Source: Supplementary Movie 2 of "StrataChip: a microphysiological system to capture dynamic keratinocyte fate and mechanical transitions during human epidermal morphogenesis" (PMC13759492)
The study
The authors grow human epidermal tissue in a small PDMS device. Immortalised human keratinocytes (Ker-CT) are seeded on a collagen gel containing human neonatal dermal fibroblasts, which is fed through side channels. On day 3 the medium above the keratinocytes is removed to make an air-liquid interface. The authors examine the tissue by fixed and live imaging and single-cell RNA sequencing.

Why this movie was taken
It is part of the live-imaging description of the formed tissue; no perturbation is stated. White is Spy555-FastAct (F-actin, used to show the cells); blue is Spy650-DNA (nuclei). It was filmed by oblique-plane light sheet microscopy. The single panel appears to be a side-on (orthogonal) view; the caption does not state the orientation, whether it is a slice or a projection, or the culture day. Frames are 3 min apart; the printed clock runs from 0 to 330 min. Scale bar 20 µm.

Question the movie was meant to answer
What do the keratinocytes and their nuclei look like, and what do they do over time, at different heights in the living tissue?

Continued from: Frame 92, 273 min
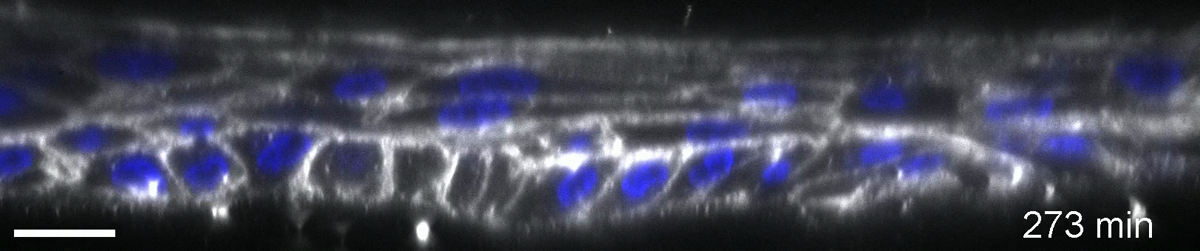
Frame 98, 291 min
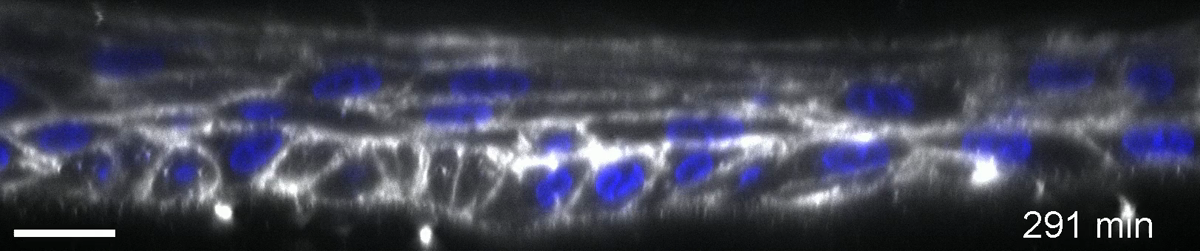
The basal keratinocyte border that had hooked down toward the matrix now concentrates F-actin into an intense knot, probably a contractile foot or crowded junction carried by moving cells. In the close-up, it thickens mostly between 279 and 285 min and travels about 6 µm, while the faint matrix spot below shifts only about 2 µm, so a fixed fibroblast process is unlikely; an oblique border could also contribute. Above it, a nucleus grows from haze to full width by about 285 min as its right neighbour fades, leaving a dark, domed profile, probably cytoplasm. No nucleus is seen climbing.

The lens-shaped cell's nucleus enlarges again at the same second-layer level, above a separate basal nucleus, so it had only drifted partly out of the section and was not being degraded.

The paired nuclear profiles I read as an arriving neighbour become one broad nucleus by 279 min, so two lobes of a single nucleus are likelier.

On the left, two basal nuclei shrink, one to specks beside F-actin puncta; section exit is likelier than fragmentation, but death is not excluded. Most tracked basal nuclei move about 2.5-6 µm, those above about 0.5-3 µm, so shear persists. F-actin also intensifies over the central basal cells, perhaps a tensed interface.

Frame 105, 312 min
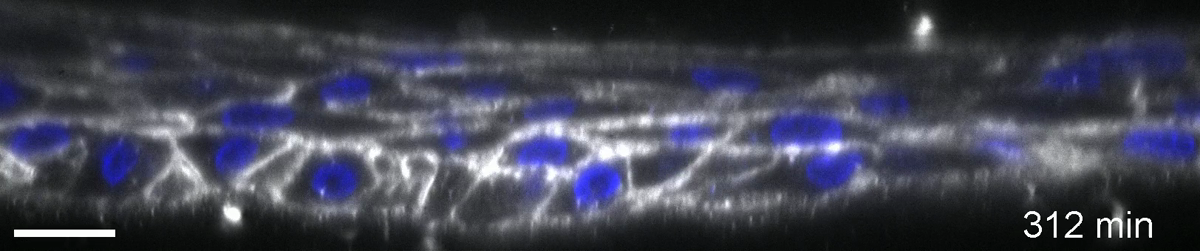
The intense F-actin knot at the right now looks transient. It fades between 294 and 306 min while the nucleus above stays broad, and that nucleus shrinks only from 309 min. A contractile foot relaxing would fit, as would its border leaving the section first. The neighbouring dark, domed profile then fills with hazy F-actin, probably a departing cell's cortex.

Basal cells elsewhere continue to slide. The lens-shaped cell broadens into a domed second-layer cell with a full-width nucleus, about 100 min after its base closed, as the basal nucleus beneath it vanishes by 312 min; another small basal nucleus vanishes nearby. The thick F-actin resolves into thin, sloping borders, favouring oblique junctions over the tensed interface I suggested. Farther right, a nucleus grows from a speck above a basal nucleus that sinks about 2 µm: probably an arriving suprabasal cell, not a climbing one, with no chromosomes suggesting division. On the left, an intact basal nucleus emerges near the earlier specks, making death less likely.

Tracked basal nuclei mostly move about 2-4.5 µm, upper nuclei about 0-1 µm, but the right edge barely moves. The bright, DNA-negative body drifting above the surface is probably shed material.

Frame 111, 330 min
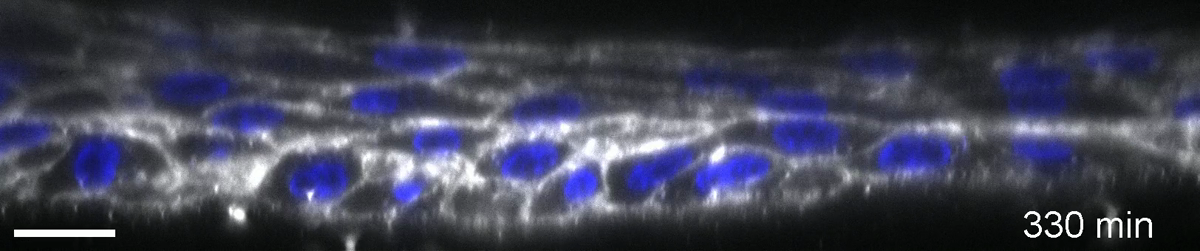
The basal keratinocytes are still exchanging through the section at the end of the movie. In the close-up, the hazy F-actin breaks into patches by 318 min, then gives way by 327-330 min to a straight basal-suprabasal border. A basal nucleus grows beneath it from haze at 324 min, and two stacked nuclei enlarge above. I assigned that haze to a departing cell; the arriving cell's cortex now fits at least as well.

Nearby, one basal nucleus reaches nearly full width between 315 and 321 min, and two more grow from specks into tilted ovals under slanting borders. The basal nucleus that had sunk fades by 324 min, while the broad suprabasal nucleus above stays. None shows chromosomes or climbs.

Tracked basal nuclei mostly move 2.5-4 µm, upper ones about 0-2 µm, and the left matrix spot barely moves. Over 330 min, then, the evidence best supports basal migration with shear beneath stable layers, and one probable delamination, in which a cell lost its matrix contact and stayed in the second layer. Differentiation itself is not reported by F-actin and DNA.

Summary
This epidermal model keeps its layers while its basal keratinocytes move. Basal cells on the matrix are tall or domed with large, rounded nuclei; suprabasal cells are wider with flatter nuclei; the top sheets are thin, with few nuclei. F-actin-rich borders outline the cells and probably hold the layers together. This arrangement is present at 0 min and persists at 330 min.

Nuclei repeatedly enter, enlarge, shrink and leave, while trackable nuclei mostly shift in a common direction. Until about 144 min roughly half of the large basal nuclei are lost from the section within 12 min; between about 159 and 273 min roughly a tenth are, and exchange rises again only partly by the end. Movement along the section continues throughout. Basal migration explains this best, although matrix sites drift about 4-5 µm over the first 2.5 h. Basal nuclei often outpace upper ones (mostly 4.5-5.5 against 2-2.5 µm over 144-159 min; 2-4.5 against 0-1 µm over 291-312 min), so the layers probably shear, though not in every interval. One basal cell probably delaminates: its footing narrows between 177 and 201 min, its base closes and lies about 6 µm above the matrix by 231 min, and it stays in the second layer. Many other domes, wedges and haze resolve into sloping borders. I could not identify any division or death.

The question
The movie answers this partly. It answers clearly for shape: the frames at 0, 54 and 123 min show rounded or oval basal nuclei in tall cells beneath flatter suprabasal nuclei, and 231 and 330 min show the same layering with many tilted basal cells. It answers partly for behaviour: basal and suprabasal nuclei move and exchange, upper nuclei less, but speed varies among neighbours and the right edge barely moved at 291-312 min. For changes of layer it offers one probable case and two ambiguous ones (about 72-90 and 102-126 min), because cells then were crossing the section quickly. It does not show differentiation, which neither label reports.

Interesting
Basal cells appear to shear beneath the upper layers. This could mean active crawling with junctions that slip. I am moderately confident in the relative motion, less in its cause. Volumetric tracking with matrix beads would separate migration from drift; inhibiting Rac or myosin, or weakening cadherin adhesion, would test the mechanism.

The delaminating cell's base retracts while its nucleus hardly rises, and a neighbour fills the space beneath (195-246 min). The paper's confocal movie shows the same order, and delamination in mouse epidermis can take 30-60 min with a narrow basal process (PMC13120672). I am moderately confident, because its nucleus stayed in the section while its base closed; a sliding overlap is the main alternative. Sparse membrane labelling in 3D with a keratin-10 reporter would show whether it loses all matrix contact and differentiates.

F-actin spots in the matrix persist while cells pass: three sites last about 2-2.5 h, dimming and re-brightening in place, before fading by about 150-175 min; later ones are shorter-lived, except one that remains at the end. They could be basal adhesions, protrusions or fibroblast processes, and I am not confident which. Live paxillin or integrin reporters in keratinocytes, with separately labelled fibroblasts, would distinguish these.

